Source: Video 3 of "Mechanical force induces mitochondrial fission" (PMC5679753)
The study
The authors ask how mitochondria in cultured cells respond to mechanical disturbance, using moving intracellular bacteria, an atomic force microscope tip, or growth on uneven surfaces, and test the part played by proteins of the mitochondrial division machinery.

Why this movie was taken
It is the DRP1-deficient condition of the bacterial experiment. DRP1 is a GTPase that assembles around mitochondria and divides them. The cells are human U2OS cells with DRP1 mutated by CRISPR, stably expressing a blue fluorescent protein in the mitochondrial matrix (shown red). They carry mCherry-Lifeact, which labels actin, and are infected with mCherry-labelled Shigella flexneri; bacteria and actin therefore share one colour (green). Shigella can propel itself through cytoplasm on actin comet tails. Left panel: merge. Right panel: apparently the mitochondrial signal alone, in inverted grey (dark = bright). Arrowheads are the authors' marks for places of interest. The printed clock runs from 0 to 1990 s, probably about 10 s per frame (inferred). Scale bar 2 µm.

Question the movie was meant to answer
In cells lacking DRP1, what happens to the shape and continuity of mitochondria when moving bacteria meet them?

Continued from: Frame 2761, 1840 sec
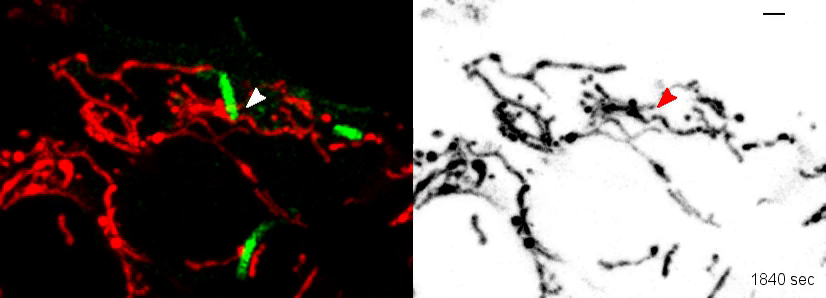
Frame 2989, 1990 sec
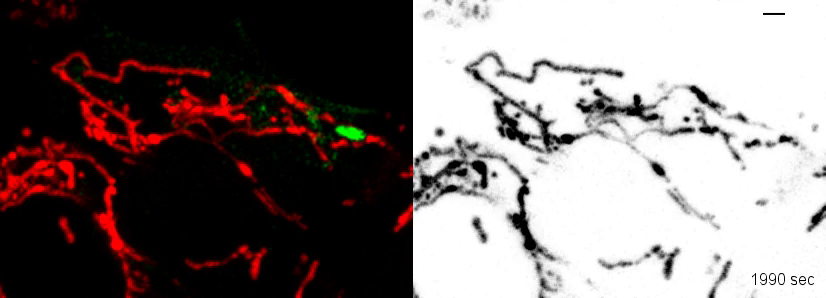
The mitochondria end the movie bent, beaded and locally thinned, but mostly still connected. The kinked tail pushes through the link between the dense cluster and the rim tubule at the arrowhead at 1840-1860 s. By 1910 s the cluster ends in a blunt stub there, and only a faint strand with a bead on it can be followed to the rim tubule up to 1990 s. Severe thinning is therefore at least as likely as mechanical rupture without normal DRP1. The rim tubule meanwhile gains a connection: from about 1900 s its inner end meets the once-free arm of the tubule beneath the cluster, through contact or fusion, which needs no DRP1. Another fine tubule bridges the cluster to the far crest.

After covering about 9 µm, the tail nearly stops against the rim tubule near the stationary body by 1940 s. Its actin then disperses by 1990 s without clearly cutting that tubule; actin recruitment probably ceased there, or the bacterium left focus.

Across the nucleus, the other tail vanishes by 1890 s and the rod again lies against the beaded mitochondrion, weakening my suggestion of splitting, although contact could mimic rejoining. The arch's free tip stays apart from the cluster.

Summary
Mitochondrial tubules normally balance fusion, DRP1-driven division and cytoskeletal pulling. Here DRP1 is mutated, and long, branched tubules coexist with bulbs and short pieces from 0 s. Shigella, driven by host actin polymerising into comet tails, repeatedly ploughs through this network, typically at 0.1-0.25 µm/s. Tubules bend, slide and thin, and many seem to part locally and then regain continuity. The link between upper tubule and bundle parts at 20 s and is spanned by 50 s. The fine tubule near the far mitochondria parts at 150 s and is traceable by 170 s; the bundle's outermost tubule parts only at about 200 s. The bundle's outer end opens at 350 s and largely reconnects by 440 s. The mitochondrion over the nucleus is interrupted from about 900 s and continuous by 1010-1020 s. The rim tubule parts at 1220 s and rejoins by 1320 s. An apparent fragmentation near the nucleus at 1140-1200 s reverses by 1300 s. Fewer separations last: the descending arm of the tubule beneath the cluster, parted at 880 s, never rejoins its stub, and its free end instead meets another tubule about 1000 s later. The arch leaves the dense cluster at about 1030 s, touches it again at 1310-1380 s and is free after 1420 s. At 1990 s the network is beaded and rearranged but still contains long tubules.

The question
Partly answered. Without normal DRP1, mitochondria meeting moving bacteria mostly bend, stretch, thin or bead, and rarely undergo convincing lasting division. Bending without breakage is clear at 110 s and along the branched tubule at 480-530 s. Parting followed by recovery is seen at 20-50, 350-440, 900-1010 and 1220-1320 s. The best lasting break, at 880 s, lies about 4 µm from the bacterium and carries a differently coloured author's arrowhead; the arch's separations also occur with no tail in contact. At the cluster's stub after 1850 s a faint strand persists. The matrix signal cannot separate a thin membrane bridge, defocus, or scission with rapid refusion, so rupture without DRP1 is neither proved nor excluded. Elsewhere the matrix compartment can constrict independently of the outer membrane, more often when Drp1 is inhibited [PMC5472732]. No DRP1-containing cell is shown here. In a companion movie of Cos7 cells not depleted of DRP1, marked divisions stay apart for about one to two minutes, but the cell type differs, so DRP1's contribution needs matched cells.

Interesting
1. Mitochondria bead reversibly, sometimes with no tail touching them (180-250 s; also 1580-1700 s under a tail). Raised membrane tension or constriction of the inner compartment, reported in neurons to increase when Drp1 is depleted or inhibited [PMC5472732], could drive it, with DRP1 normally cutting the necks. Beading is fairly certain, its cause is not; cell stress or phototoxicity are alternatives. Test with outer- and inner-membrane markers, a tension probe, uninfected cells, and restored DRP1.

2. Connections change away from bacteria: the arm parted about 4 µm from one at 880 s, and the arch let go at about 1030 and 1420 s. Tension may travel along tubules to weak points, perhaps ER contacts, or tubules may simply release weak contacts. Moderate confidence for tension at 880 s, low for the arch. Test by pulling a tubule with a controlled tip while imaging ER, and by depolymerising microtubules to remove motor pulling.

3. Tails lose actin beside mitochondria (about 490, 1200 and 1950-1990 s). Mitochondria may obstruct bacteria or favour septin caging: in HeLa cells mitochondria promote cages, and Drp1 depletion raised their number about 1.4-fold [PMC4931556]. Low confidence, since defocus or chance could explain it. Test with volumetric imaging, a separate bacterial label and septin markers.

